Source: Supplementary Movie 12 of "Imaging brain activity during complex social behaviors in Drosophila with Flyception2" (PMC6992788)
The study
The authors track a walking male fly by three retroreflective beads on a coverslip over a window in his head, and image labelled neurons while he is with a female.

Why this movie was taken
To illustrate adapting the system for finer-resolution recording of male behaviour together with neural activity. Left to right, following the paper's standard layout: arena-view (blue dot male, red dot female); fly-view of the male's head (bright spots are the beads); tdTomato (calcium-independent); GCaMP6s (calcium sensor); tdTomato with the GCaMP6s/tdTomato ratio in rainbow pseudocolour over the labelled neurons. Close-ups are digitally rotated and centred so the male faces down. In similar movies a slashed-o marks frames excluded from quantification. The caption available is cut off, so the driver is unsure (P1a-Gal4, P1 neurons, or R25E04-Gal4, mAL neurons). Arena 44 × 40 mm; arena and fluorescence recorded at 50 Hz, fly-view at 1000 Hz; playback speed not known, no clock or scale bar visible in the frames seen.

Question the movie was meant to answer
What behaviour of the male can be seen in the close-up view, and does the ratio signal in the labelled neurons change alongside it?

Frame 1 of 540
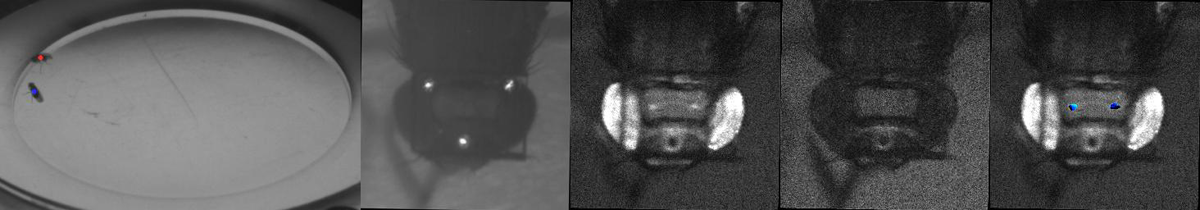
A male fly's brain is being read out while he walks freely near a female. In other work, taste neurons on a male's forelegs detect female cuticular pheromones when he taps her, and their signals reach the central brain by two routes: excitation onto P1 neurons, which promote courtship, and inhibition through GABA-releasing mAL neurons, which restrains P1. The labelled cells here could be either type, so a rise in activity could mean courtship drive or the brake on it. Calcium entering active neurons brightens GCaMP6s, whereas tdTomato does not respond to calcium; their ratio therefore reports activity while cancelling much of the effect of head movement. The test is whether that ratio changes with a behaviour such as tapping.

At the start, the pair is close together at the arena wall, near enough for the male to see and probably smell her, but they are not clearly touching. Two small tdTomato-labelled clusters lie on either side of the midline beneath the head window. Both have a low ratio, slightly higher on one side, and GCaMP6s is barely above background, suggesting little activity. The intense eye signal is not the ratio readout. A blurred, leg-like shape beside his head may be a foreleg, but one frame cannot show tapping.

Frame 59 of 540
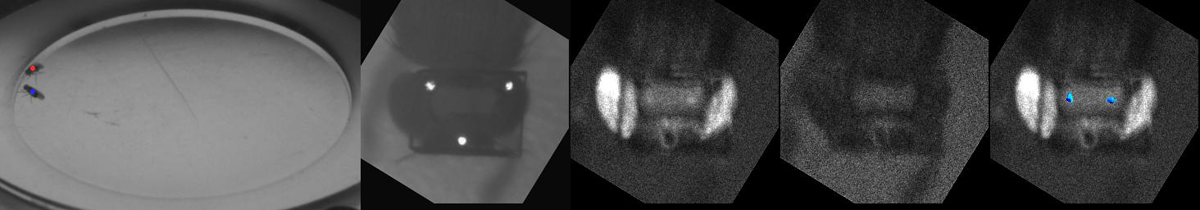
The male is probably grooming rather than courting. He stays almost in place while his forelegs move repeatedly in front of and beside his head, at one point extending nearly parallel, consistent with leg rubbing or head cleaning. This supports the earlier foreleg reading. Tapping is less likely for most of this period because a gap separates him from the female, but her slow approach along the wall leaves it less certain at the end. He then turns sharply, perhaps starting to respond to her.

The labelled neurons stay at a low ratio throughout these foreleg movements, so leg motion alone does not appear to recruit them strongly. The initial side-to-side difference does not persist and was probably noise. Both clusters read slightly higher around the turn, but GCaMP6s shows no clear rise and the tdTomato clusters blur, so this cannot yet be called a calcium response.

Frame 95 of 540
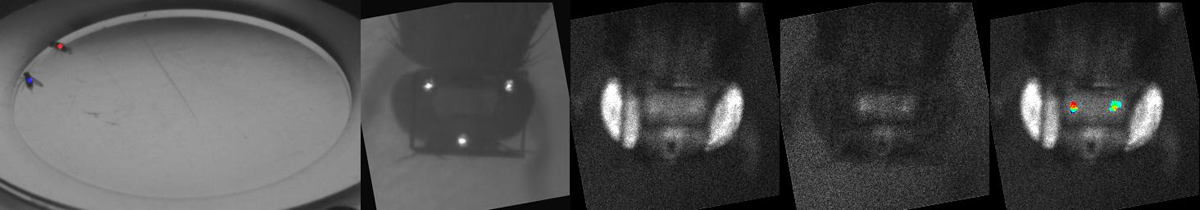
The male meets the female, extends one wing in courtship, and the labelled neurons become active, the first convincing calcium response here. He pivots to face her and closes the gap until their heads almost touch. Her rounded, autofluorescent body, perhaps an eye, lies just ahead of his head, and a blurred leg reaches from him to its edge, so a foreleg tap is likely, though the touch itself is not resolved. From about frame 77 he swings one wing away from his body and holds it there. In other work such unilateral wing extension is part of courtship song; wing vibration cannot be seen here. The female leaps away onto the rim within one frame (87 to 88), and he stays behind with the wing still out.

The ratio starts climbing at about frame 71, during the approach and just before the wing opens, and by frame 93 it has nearly doubled on both sides. GCaMP6s spots brighten while tdTomato does not, so calcium rather than focus explains the rise.

Because the rise begins first, wing movement cannot have started it; pheromone input from the forelegs fits, and vision or smell could contribute. Strong P1 activation promotes wing extension in other work [PMC4749567], so P1 neurons driving the display would fit, but mAL neurons also receive female pheromone input [PMC4695383].

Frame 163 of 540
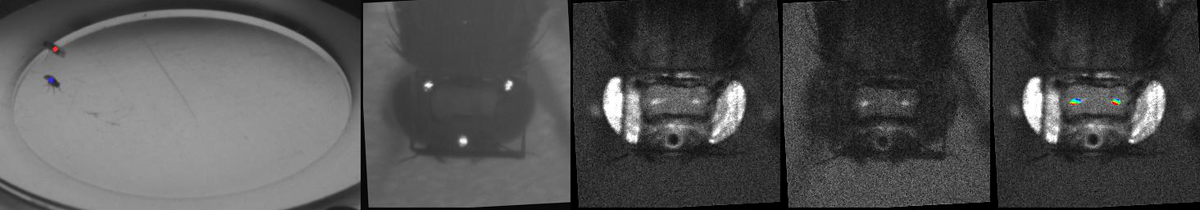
The male ends his wing extension and turns away, while the labelled neurons stay active well beyond it. The wing remains out until about frame 103 and is folded by 105. He then swings round, leaves the wall, walks a short way and stops about a body length from the nearly stationary female, with his head directed away from her.

The ratio peaks only after the wing has folded, at roughly twice its starting level, first on one side (about 116–130) and then on the other (about 131–145). GCaMP6s brightens more than tdTomato, so calcium rather than refocusing explains most of it. Activity then eases on both sides but does not return to rest: at the end it is still about 1.7 times the level before the encounter. The steep gradient inside each small cluster suggests slight channel misalignment, so the cluster average is the safer reading.

Activity therefore outlasts both contact and wing extension, as expected from slow GCaMP6s decay, sustained firing, or a lingering courtship state; other work shows that P1 activation can leave a state lasting minutes [PMC4749567]. Nearness alone, with whatever sight or smell it provides, does not hold the neurons at their peak. P1 and mAL remain unresolved.

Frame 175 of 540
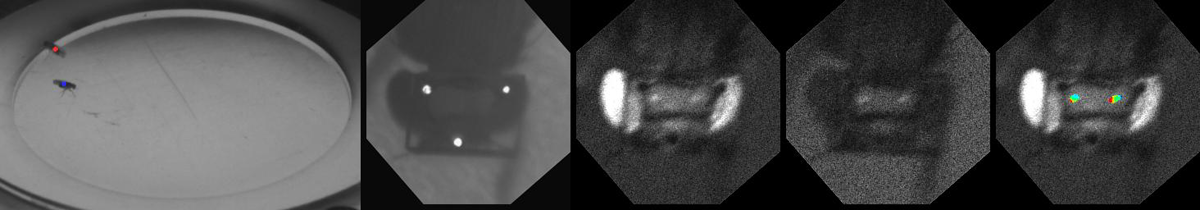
The male reorients while the labelled neurons keep residual activity and give no new response. He holds still at first, then swings through a sharp turn and takes a small step, while the female stays almost stationary at the wall. His wings are folded, the step does not close the gap between them, and nothing of her appears beside or ahead of his head, so this is neither pursuit, wing display nor a tap. It could be a pause in courtship or simply exploratory walking.

The ratio holds steady at about 1.7 times its level before the encounter. High values sit along one edge of each small cluster and shift as his head rotates, which supports the earlier suspicion of channel misalignment. The clusters look broader as he turns, but tdTomato smears at that moment, so head motion or defocus is the likelier cause. Turning near the female, without evident contact, does not add to the activity left over from the meeting.

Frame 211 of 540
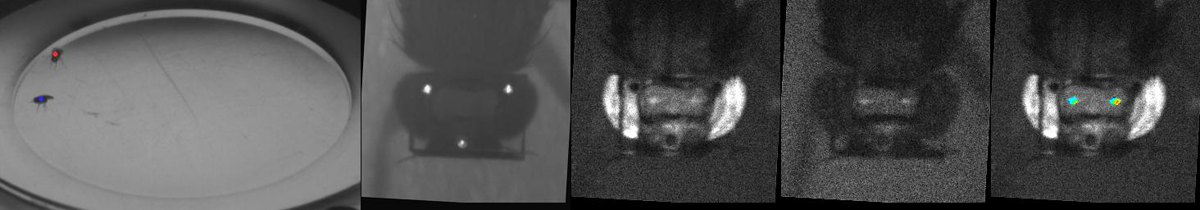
The male keeps walking and turning near the female, wings folded, while activity left from the meeting slowly runs down. He swings round in steps, stands facing away from her for a while, then walks in a shallow arc past her toward the wall; she reorients and shifts only slightly. The gap between them never closes, and no female body appears ahead of his head, so tapping is unlikely. The arc could loosely resemble courtship circling, but steady orientation toward her is not evident and no wing is extended, so exploratory walking fits at least as well.

The ratio drifts down from about 1.7 to about 1.5 times the level before the encounter. One side rebounds briefly around frames 182–192, when no meeting or wing display accompanies it, so it could be a small spontaneous fluctuation or a focus effect. Locomotion and a nearby female therefore still seem insufficient to drive these cells strongly, although a brief response within the excluded frames could have been missed.

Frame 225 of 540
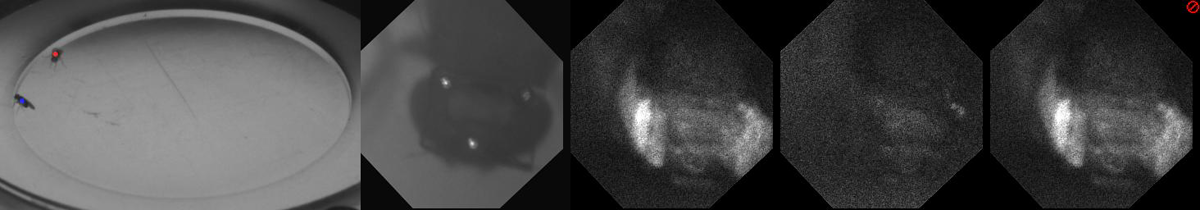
The male walks on to the arena wall and then turns, with no sign that he is engaging the female. She stays almost still while he moves away from his earlier position beside her, and no female body or reaching foreleg is evident ahead of his head, so tapping is unlikely. He slows at the edge and his body swings round. At the end his head shifts and probably tilts, as one bead dims and the whole brain smears, perhaps because he is stepping onto the sloping rim. This looks more like exploring or negotiating a boundary than courtship.

Many frames are excluded, but the usable ones scattered through the walk agree: the ratio stays level on both sides, at about one and a half times its level before the first meeting. The neurons therefore hold modest residual activity and do not respond to walking or to reaching the wall. The late GCaMP6s speck lies beside the dimmed bead, outside the clusters, so it is not neuronal activity.

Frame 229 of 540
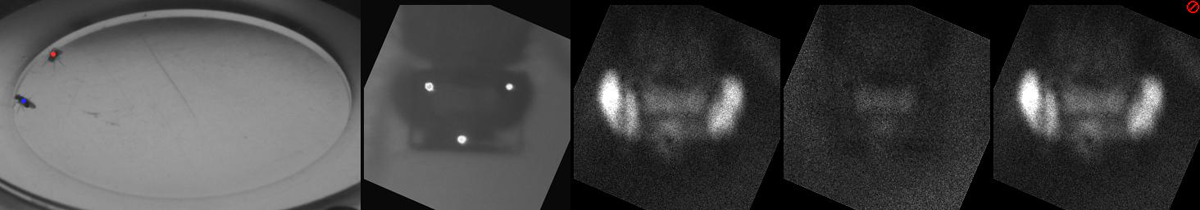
The male steadies at the arena wall, still not engaging the female. His head comes level almost at once: the dimmed bead brightens, all three beads become distinct, and the smeared brain sharpens. This supports a brief tilt, perhaps from stepping onto the rim, rather than lasting damage or a change in the labelled cells. His heading then shifts only slightly while he stays in place; the female also remains nearly still, well out of foreleg reach, so tapping is not plausible here.

The two tdTomato clusters reappear on either side of the midline, then soften together with the eyes and the rest of the brain, which points to defocus rather than a cellular change. GCaMP6s stays dim and diffuse, with no clear spots at the clusters even when tdTomato is sharpest. A strong response therefore seems unlikely at that moment, but every frame is excluded from quantification and no ratio is shown, so modest activity cannot be ruled out.

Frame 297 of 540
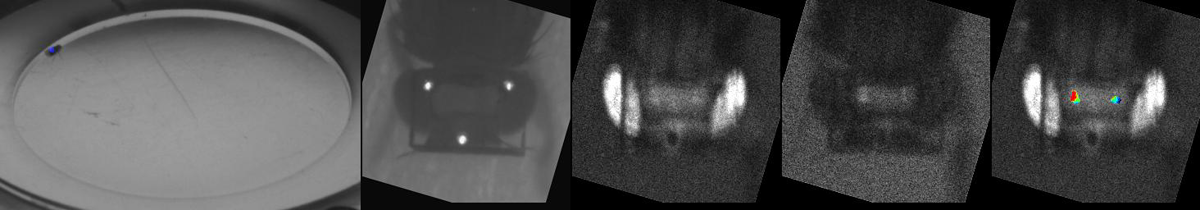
The male courts the female at a second close meeting, and the labelled neurons respond again. He walks along the wall while she comes toward him, and by about frame 247 they stand head to head, with part of her body just ahead of his head, within foreleg reach. A tap is plausible, though no touch is resolved. From about frame 256 he extends one wing, the opposite one from the first meeting, and holds it out until about 270. She leaps up onto the sloping surround at 262–263. He then brings his head onto the rim where she left, his wings still partly spread for a while.

The ratio is steady on arrival, at about one and a half times its starting level. It begins to rise at about the time the wing opens and peaks on both sides around frames 273–280, at a little over twice the starting level, after she has gone. Distinct GCaMP6s spots stand out without a matching tdTomato change, so calcium entry explains the rise. By the end it is falling, faster on one side, as the male moves along the wall toward where she had been, perhaps searching.

Activity has now accompanied wing extension in both meetings. The rise outlasts her presence, as a brief contact cue followed by sustained firing or slow GCaMP6s decay would produce. P1 and mAL neurons remain unresolved.

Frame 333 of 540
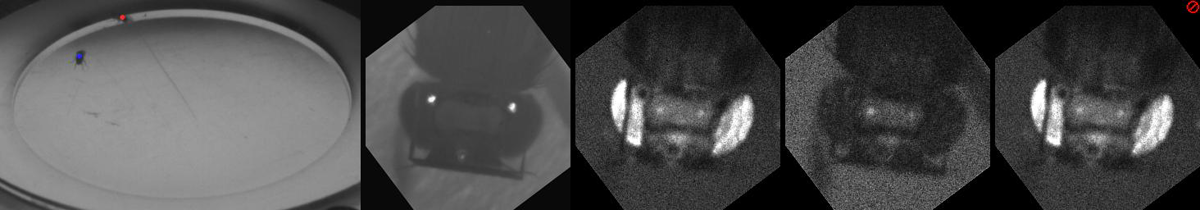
The labelled neurons stay active well after the second meeting as the male searches or explores without meeting the female again. He walks along the wall toward where she had leapt; when she is next tracked, on the rim, she is more than a body length away. He then turns off the wall and stays apart from her rather than following, wings folded, and none of her body is evident near his head, so a foreleg tap is unlikely.

The ratio comes down from its peak but settles rather than collapsing, at about 1.8 times the level before the first meeting on both sides. High values shift between the edges of the small clusters, which fits channel misalignment. The gradual decline without renewed contact or wing display again fits activity outlasting a brief encounter, through sustained firing, a lingering courtship state or slow GCaMP6s decay.

At the end his front bead fades, probably because his head pitches, and frames are excluded. One GCaMP6s spot remains distinct against its tdTomato counterpart, so activity there probably persists, though it cannot be quantified.

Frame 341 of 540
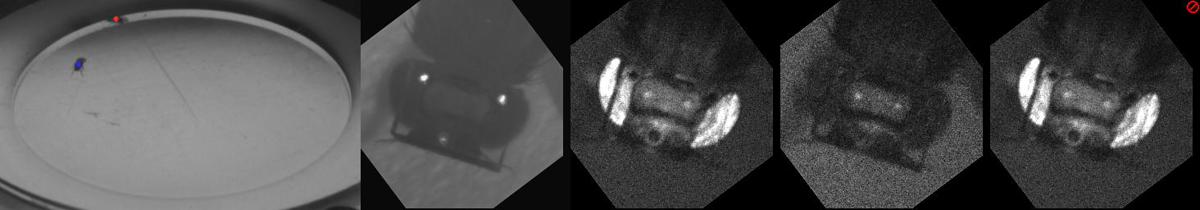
The male pauses away from the wall and turns slightly, without engaging the female. She creeps along the rim and the gap shrinks a little, but she stays well beyond foreleg reach, so tapping is not plausible. Thin leg-like lines and a brief pale blob beside his head and thorax probably come from legs moving as he adjusts his stance. His front bead partly reappears at the end, which supports the earlier reading that its fading came from head pitch.

The labelled neurons give no new response but probably keep some activity. GCaMP6s spots are distinct on both sides midway, one brighter, and stand out from tdTomato more than they did before the first meeting, so focus alone does not explain them. The brighter one weakens slightly by the end while tdTomato stays distinct, a hint that calcium is slowly falling. Every frame here is excluded and shows no ratio, so this reading is tentative.

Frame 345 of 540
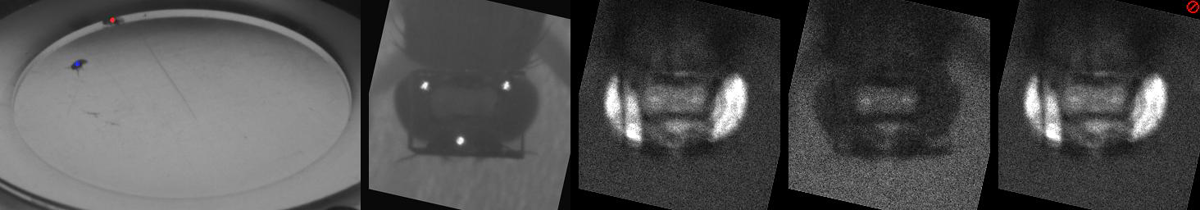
The male stops pausing and turns sharply on the spot, still without engaging the female. He holds his heading for most of this stretch while legs shift beside his head, seen as a faint blob next to one eye that is probably an autofluorescent leg segment. His body then swings round within about one frame. The female only creeps along the rim, well beyond foreleg reach, and his turn does not bring him nearer or clearly toward her, so this is more likely exploratory reorientation than pursuit.

His front bead brightens, fades again just before the turn and is bright after it, so his head probably pitched and then levelled.

The labelled neurons show no new response. GCaMP6s spots stay distinct before the turn, then soften together with the tdTomato clusters and eyes, as defocus would produce. GCaMP6s relative to tdTomato changes little, so modest activity left from the last meeting probably persists, but all frames remain excluded and cannot settle it.

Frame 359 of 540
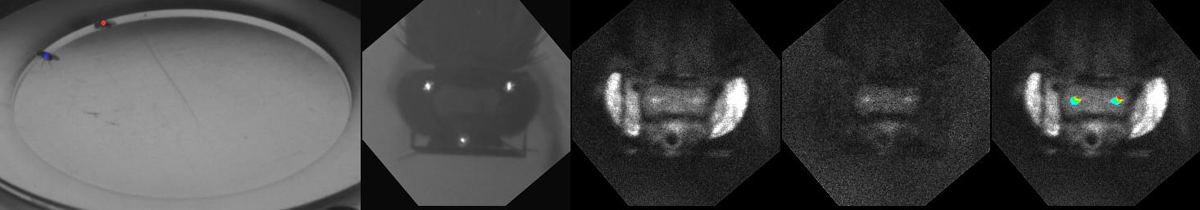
The male's turn leads into a steady walk to the arena wall, not an approach to the female. He keeps much the same heading while dark, leg-like shapes sweep beside his head, as expected from stepping, and his wings stay folded. She creeps along the rim in roughly the same direction, so the gap stays well beyond foreleg reach and no tap is plausible. This supports exploratory reorientation, although he may still be keeping her in view.

Ratio values return in several frames and read intermediate, at about 1.6 times the level before the first meeting and nearly unchanged through the walk. Higher values sit along one edge of each cluster, on a similar side in both, which fits channel misalignment better than two cells firing in matching patterns. The neurons therefore keep modest activity from the last meeting without a new response. With no rise during sustained walking, locomotion again seems insufficient to drive these neurons strongly, and a female visible at a distance adds no clear response.

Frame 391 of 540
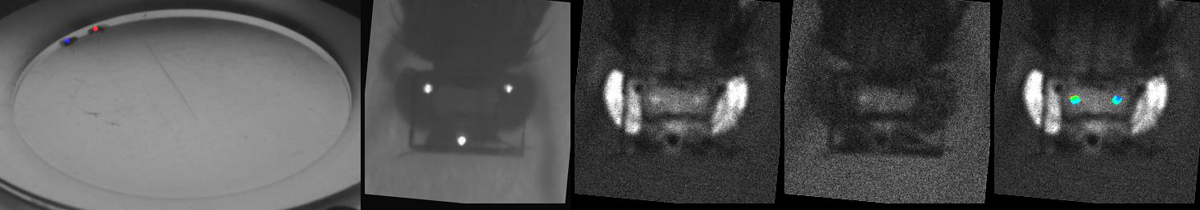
The male turns from the wall edge and walks along it toward the female, his first clear approach since the second meeting. He pauses, swings round, then speeds up over the last third of this stretch, roughly halving the distance between them. The female adds a little by creeping toward him. This looks more like pursuit than the recent exploratory turns, probably guided by sight or smell, though following the wall would take him the same way. His wings are folded, and no female body lies ahead of his head yet, so no tap is evident.

The labelled neurons do not rise as he approaches. The ratio eases down to about 1.4–1.5 times the level before the first meeting, much as it was on arrival at the second, and the excluded frames show no obvious brightening of GCaMP6s over tdTomato. These cells therefore need not increase their activity for him to approach. Their residual activity could still maintain a readiness to court, so the movie does not show approach with the cells fully silent.

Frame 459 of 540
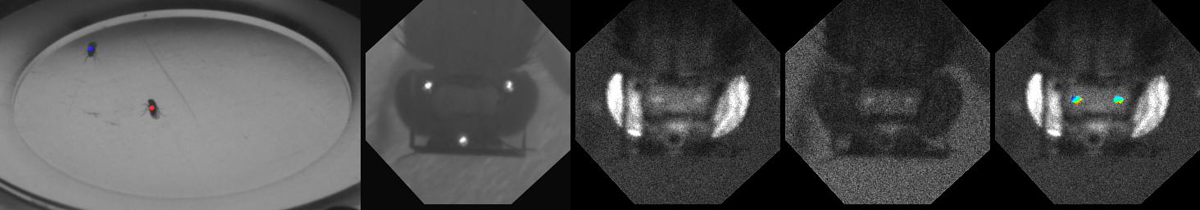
The male completes his approach, making a third close meeting with the female, but this time the labelled neurons give at most a weak response. Her autofluorescent body lies just ahead of his head for much of about frames 401–423, and a blurred streak between them could be a foreleg, so a tap is plausible but unresolved. No wing extension is evident, although he stands against the dark rim where a wing would be harder to see. She leaps away at 424 and moves erratically across the floor with wings opening, coming to rest by about 446, while he lags at the wall, steps off it and stops without following.

The ratio is about 1.4 times its starting level at the closest point and creeps up to only about 1.5 times afterward, with high values along one edge of each cluster that suggest misalignment. The clear delayed peak seen twice before is missing, and nearly every frame here is usable, so a large response was not hidden.

Close contact alone therefore does not reliably drive these cells. The weak response goes with the absence of visible wing extension, so activity may follow courtship display or arousal more closely than proximity. No effective tap, or adaptation, could also explain it. P1 and mAL remain unresolved.

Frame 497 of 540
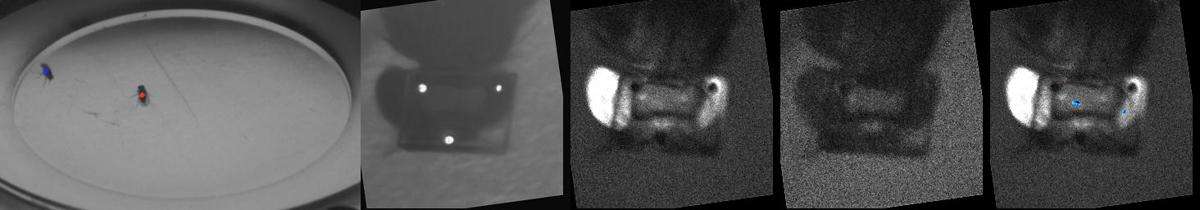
The male leaves the female behind and walks on along the wall, while activity in the labelled neurons drifts slowly down. He covers most of the distance early, then slows at the edge and turns, while she moves little in the open floor. His wings are folded, no female body lies near his head and the gap has widened, so neither pursuit nor tapping is plausible; exploration or an attempt to climb the rim fits better.

The ratio goes from mixed to mostly low or intermediate, but remains above its level before the first meeting, and GCaMP6s shows no strong spots. This extends the missing delayed peak after the third meeting. Walking and turning again fail to recruit these cells.

At the end his head probably rolls: one eye broadens, the other narrows, and one bead dims. One ratio patch then falls on the narrowed eye instead of a cluster, so that very low final reading should not be taken as neuronal silencing.

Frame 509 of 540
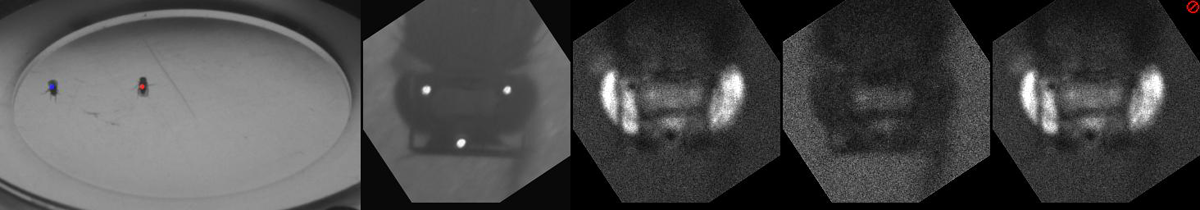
The male levels his head and turns slowly at the arena edge, still without engaging the female. The eye that had looked broad narrows while the other widens, until the two are nearly symmetrical, and the dimmed bead brightens. This confirms that he had rolled his head, probably while negotiating the sloping edge. He shifts only slightly inward, and his turn is gradual, then faster at the end. Faint shapes beside his head and thorax are probably stepping legs. The female stays almost still, many body lengths away, so a tap is not plausible.

The labelled neurons remain quiet. Once his head begins to level, the ratio patches return to both clusters and read mostly low to intermediate, which supports treating the very low reading on the eye as misplaced sampling. One side's patch later nearly vanishes, probably for a similar reason, as its tdTomato is faint. GCaMP6s shows no distinct spots, so postural adjustment and turning again evoke no clear response, although two of the sampled frames are excluded.

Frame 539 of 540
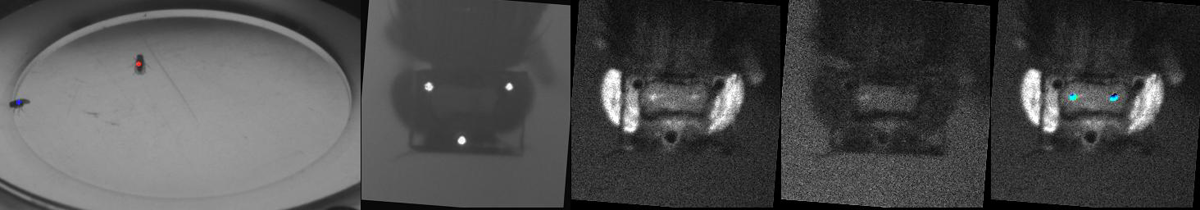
The male turns outward, walks the short distance to the arena rim and stops there, ending the movie away from the female. His turn and walk fill the first two-thirds of this stretch. She stays almost still in the open floor, far beyond foreleg reach, and his wings are folded, so this is exploration or probing the boundary rather than courtship.

The labelled neurons are close to rest, though not quite back to it. The ratio falls on both sides to its lowest level since the first meeting and becomes even between them as he stops, but it is still about 1.2 times the level at the start. The tdTomato clusters sharpen into distinct points, and GCaMP6s shows a weak matching spot on one side only, so poor focus is not hiding a strong response.

Overall, activity rose strongly in the two close meetings in which he extended a wing, and barely in the third, where no extension was seen. It did not rise with walking, turning or foreleg movement alone, and each rise outlasted the meeting and then declined slowly. That fits a female cue, perhaps a tap, that arouses these cells along with courtship display, but no touch was resolved and the driver cannot be settled here.

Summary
In other work, a male's foreleg taste neurons detect female pheromones and drive both P1 neurons, which promote courtship, and GABA-releasing mAL neurons, which restrain P1 [PMC4695383]. Calcium entry into the labelled neurons brightens GCaMP6s but not tdTomato, so their ratio reports activity. With no clock, times are frame numbers; if each frame is one 50 Hz image, the movie lasts about 11 s.

The neurons were quiet during probable foreleg grooming (1–59). At the first close meeting (59–95) the ratio began to rise as the male closed in (about 71), just before he extended one wing (about 77–103). The female leapt away (88), the ratio peaked later at about twice its starting level, then declined slowly (95–229) without returning to rest. At a second meeting he extended the opposite wing (about 256–270), she leapt away (262), and the ratio peaked again (273–280) and slowly declined (280–359). He approached again without a rise (359–391). A third close meeting (about 397–423), without visible wing extension, gave at most a weak rise. She leapt off, he left, and the ratio ended slightly above its starting level (539). Many frames were excluded, particularly 212–237 and 329–345.

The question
Largely answered. The close-up shows foreleg movements resembling grooming (1–59), stepping, turning, head tilts, and close encounters in which the female's body lies just ahead of his head, with a foreleg reaching toward her at the first. A tap is likely then, but no touch is resolved. The arena view adds unilateral wing extension, the posture of courtship song, at the first two meetings. The ratio rises to about twice its starting level with both of these meetings, on both sides, because GCaMP6s brightens without a matching tdTomato change. It changes little with the third meeting, grooming, walking or turning. In the study's calcium-independent P1 control (Supplementary Movie 6), the ratio stays nearly flat during courtship, so movement alone is unlikely to produce these swings. Activity therefore accompanies courtship encounters, not movement in general. The movie cannot show that tapping caused it. The paired clusters lie at a place and spacing similar to those in the study's P1 movies, which is suggestive of P1 but not proof.

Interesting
First, at the first meeting the ratio rose before the wing opened. Wing movement therefore did not start the response, and these cells could help trigger the display, as P1 activation does in other work [PMC4749567]. I am moderately confident of this order at the first meeting; at the second the two began at about the same time. Silencing the cells on approach, or activating them briefly, would test it.

Second, activity peaked after the female had gone, outlasted wing folding and declined slowly, staying well above the starting level between meetings. This could be slow GCaMP6s decay at first, with sustained firing or a lingering courtship state later. I am confident of the slow decline, less so of the cause. Electrophysiology or a faster sensor would separate these.

Third, the third meeting lacked both a strong response and visible wing extension, and excluded frames cannot explain it. The male may not have tapped effectively, or the response may have adapted. Confidence is low with three encounters. Repeated, filmed taps on the same and fresh females, with foreleg taste receptors intact or removed, would separate these.

